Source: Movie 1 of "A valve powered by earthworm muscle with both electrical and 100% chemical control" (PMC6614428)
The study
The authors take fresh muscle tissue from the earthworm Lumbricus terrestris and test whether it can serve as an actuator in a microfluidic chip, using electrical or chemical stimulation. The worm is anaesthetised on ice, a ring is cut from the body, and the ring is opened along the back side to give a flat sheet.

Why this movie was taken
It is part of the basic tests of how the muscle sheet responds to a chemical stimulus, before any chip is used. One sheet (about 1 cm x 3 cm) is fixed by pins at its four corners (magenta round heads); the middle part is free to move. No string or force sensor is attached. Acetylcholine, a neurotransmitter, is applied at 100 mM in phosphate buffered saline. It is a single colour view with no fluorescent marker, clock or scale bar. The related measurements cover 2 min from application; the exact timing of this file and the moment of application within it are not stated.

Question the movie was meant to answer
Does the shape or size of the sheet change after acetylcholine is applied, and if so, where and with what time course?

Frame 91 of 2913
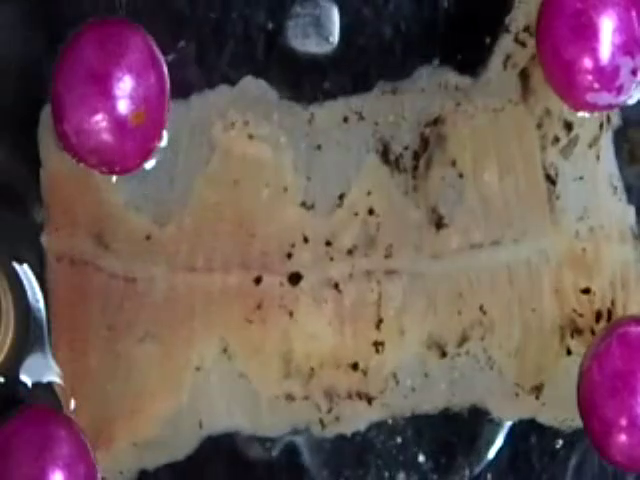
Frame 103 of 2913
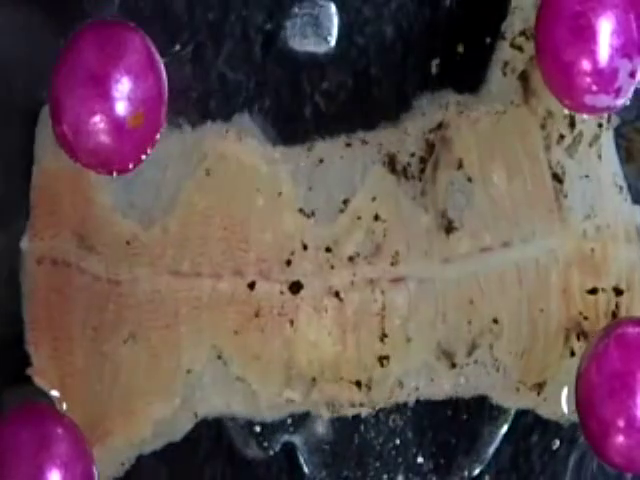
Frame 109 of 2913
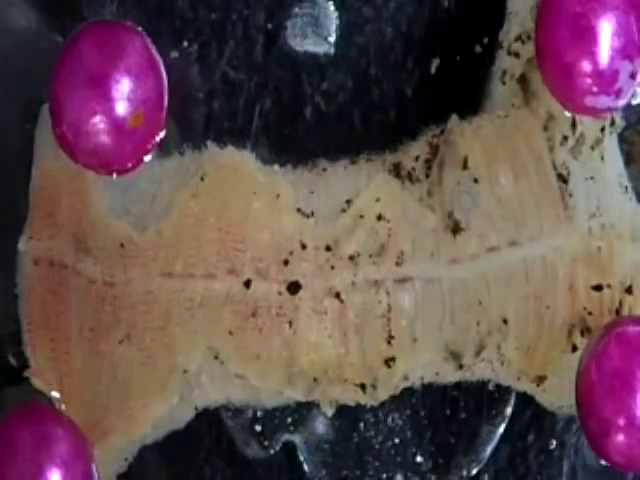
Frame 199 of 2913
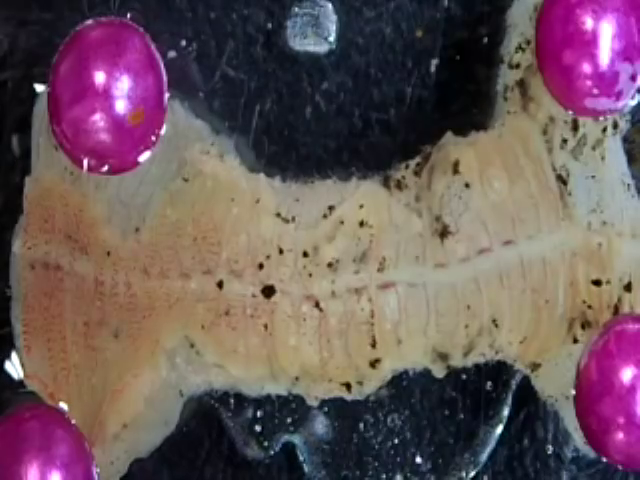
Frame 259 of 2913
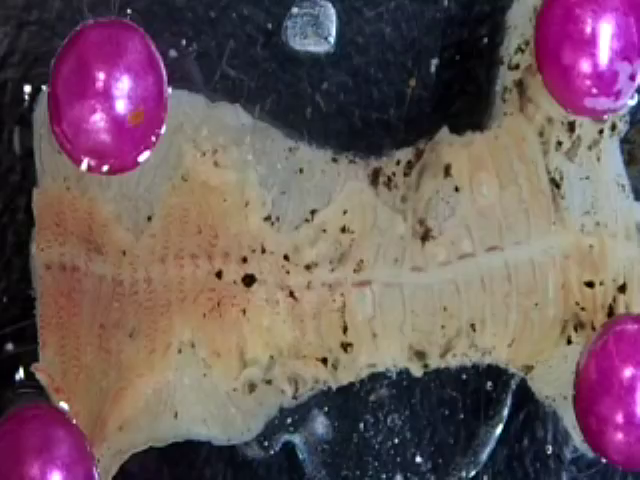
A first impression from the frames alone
The first and largest outline change may be passive curl released when liquid lifts the sheet, rather than muscle contraction. Seen: before the liquid, bright menisci around the pins suggest that the sheet lies in a shallow film. Soon after liquid sweeps in, both margins move inward fastest at once and slow smoothly, while inner specks do not approach each other. Inner narrowing and longitudinal shortening appear only about 100 or more frames later. Established: surface tension can hold a thin wet sheet flat, and opened tubular tissue often carries residual stress. Inference: flooding could remove the capillary hold, so stored curl appears before acetylcholine acts. Active contraction of the outer circular layer is still possible, and the later re-curling under liquid shows that passive release cannot explain every curl.

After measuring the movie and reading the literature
Worm sheet's first 'shrinkage' is edge curling
In one opened earthworm body-wall sheet flooded once with acetylcholine solution, the apparent width fell by about 37% because the edges rolled out of view while the middle did not narrow; whether muscle or simple wetting caused the roll cannot be decided without a saline-only test.

The cause of the first curl cannot be decided: the tests it needs (saline alone, a sheet already submerged, dead tissue, side view) do not exist in the paper's movies. All that follows is one sheet and one flooding; 4 of 4 other movies show no tissue.

What is seen. The opened body wall lies inner face up and is still before frame 76. Liquid then appears, and the pin menisci vanish by frames 91-96. The edges begin to move at frames 91-101 and reach half their travel at 101-106 in 17 of 17 usable edge positions; width falls by about 37% and the motion slows smoothly. Marginal specks slip out of sight, while mid-sheet specks do not approach each other across the width in 3 of 3 regions. The first reader is right that this is edge curl and not central narrowing. Real narrowing follows from about frame 221 on the left and 271 in the middle.

What was missed. During the curl, 2 of 3 regions lengthen along the body by 20-24%. The right region curls too but shortens by 1-8%, and lengthens only later. Pin and background are back in place by frame 151, so this is not optical.

Is the curl passive? Against it: the sheet unrolls under liquid, broadly left to right, and partly re-curls under liquid. In Fig. 2c, apparently another take, the sheet narrows with the menisci kept (by eye). For it: onset coincides with meniscus loss, no circular shortening was measured during the curl, and the re-curl is much slower. An artery layer that lies flat outside liquid regains its curve in saline. Unrolling could also be a passive curl flattened later by longitudinal muscle.

My commitment is active bending by the outer circular layer 60%, mixed 25%, passive as main cause 15%. The active reading borrows from closed worm segments, where circular contraction lengthens the body, but curl went with lengthening in only 4 of 6 region-events here. Muscle, layer and roll direction are inferred, and a reflex is as possible as a direct drug effect.

The source plots this width curve in Fig. 2d and calls it contraction; it does not mention curl or lengthening in the passages read. What remains new is modest: the top-view width in this movie mixes curl with narrowing. The same volume of saline alone, filmed from the side, would decide it.

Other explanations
1. Passive release of stored curl as main cause (the finding), about 15%. FOR: menisci before and lost at onset; near-simultaneous start at 17 of 17 edge positions; smooth slowing; no circular shortening in the middle; the submerged re-curl is much slower than the first curl; artery precedent. AGAINST: axial lengthening of 20-24% in 2 of 3 regions is not expected from edge curl alone; unrolling and re-curl under liquid; curl with menisci kept in Fig. 2c. Untested, not excluded.
2. Mixed, about 25%: liquid frees a sheet held by film tension and friction, so existing muscle tone or stored axial stress can bend and lengthen it. Fits the timing, the speed and the lengthening; not separable here.
3. Reflex to touch, flow or temperature instead of direct drug action: a sub-case of active; the 0.6-1 s delay fits either.
4. Optical artefact or camera drift: rejected for the sustained change; pin and background are at zero by frame 151.
5. In-plane contraction of the whole width: rejected for about frames 91-201 in the mid region; real narrowing follows from about 221 (left) to 271 (mid).

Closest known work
Nearest: PMC11975091 (opened; human carotid layers): the detached outer layer lies flat under gravity and regains its cylindrical shape on immersion in saline. Same idea as the passive reading; differs in tissue (dead, frozen), no drug, no reversal.
PMC6614428 (opened, source): same width drop, called contraction; curl and narrowing not separated.
PMC9884293 (opened): circular contraction lengthens and longitudinal contraction shortens a closed worm segment; here the cavity is open.
PMC10722302: search result only, not opened.
Left as new: in one sheet, the first width drop is edge roll without central narrowing, with axial lengthening in 2 of 3 regions. Nothing closer appeared in 7 searches, which miss older physiology journals.

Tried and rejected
First edge finder was misled by dark specks at x=400-440 and was replaced; the second still fails at the lower edge of x=430 before liquid and at x=520. A single affine fit over the whole centre had large residuals, so three regions were fitted. The upper-region fit was truncated and not used. Fig. 2c was judged by eye only. Camera drift and refraction were tested and rejected. My earlier wording that curl and lengthening share one sign pattern in all events was narrowed to 4 of 6 region-events. The idea of a peristaltic sequence rests on 1 event and is not claimed.

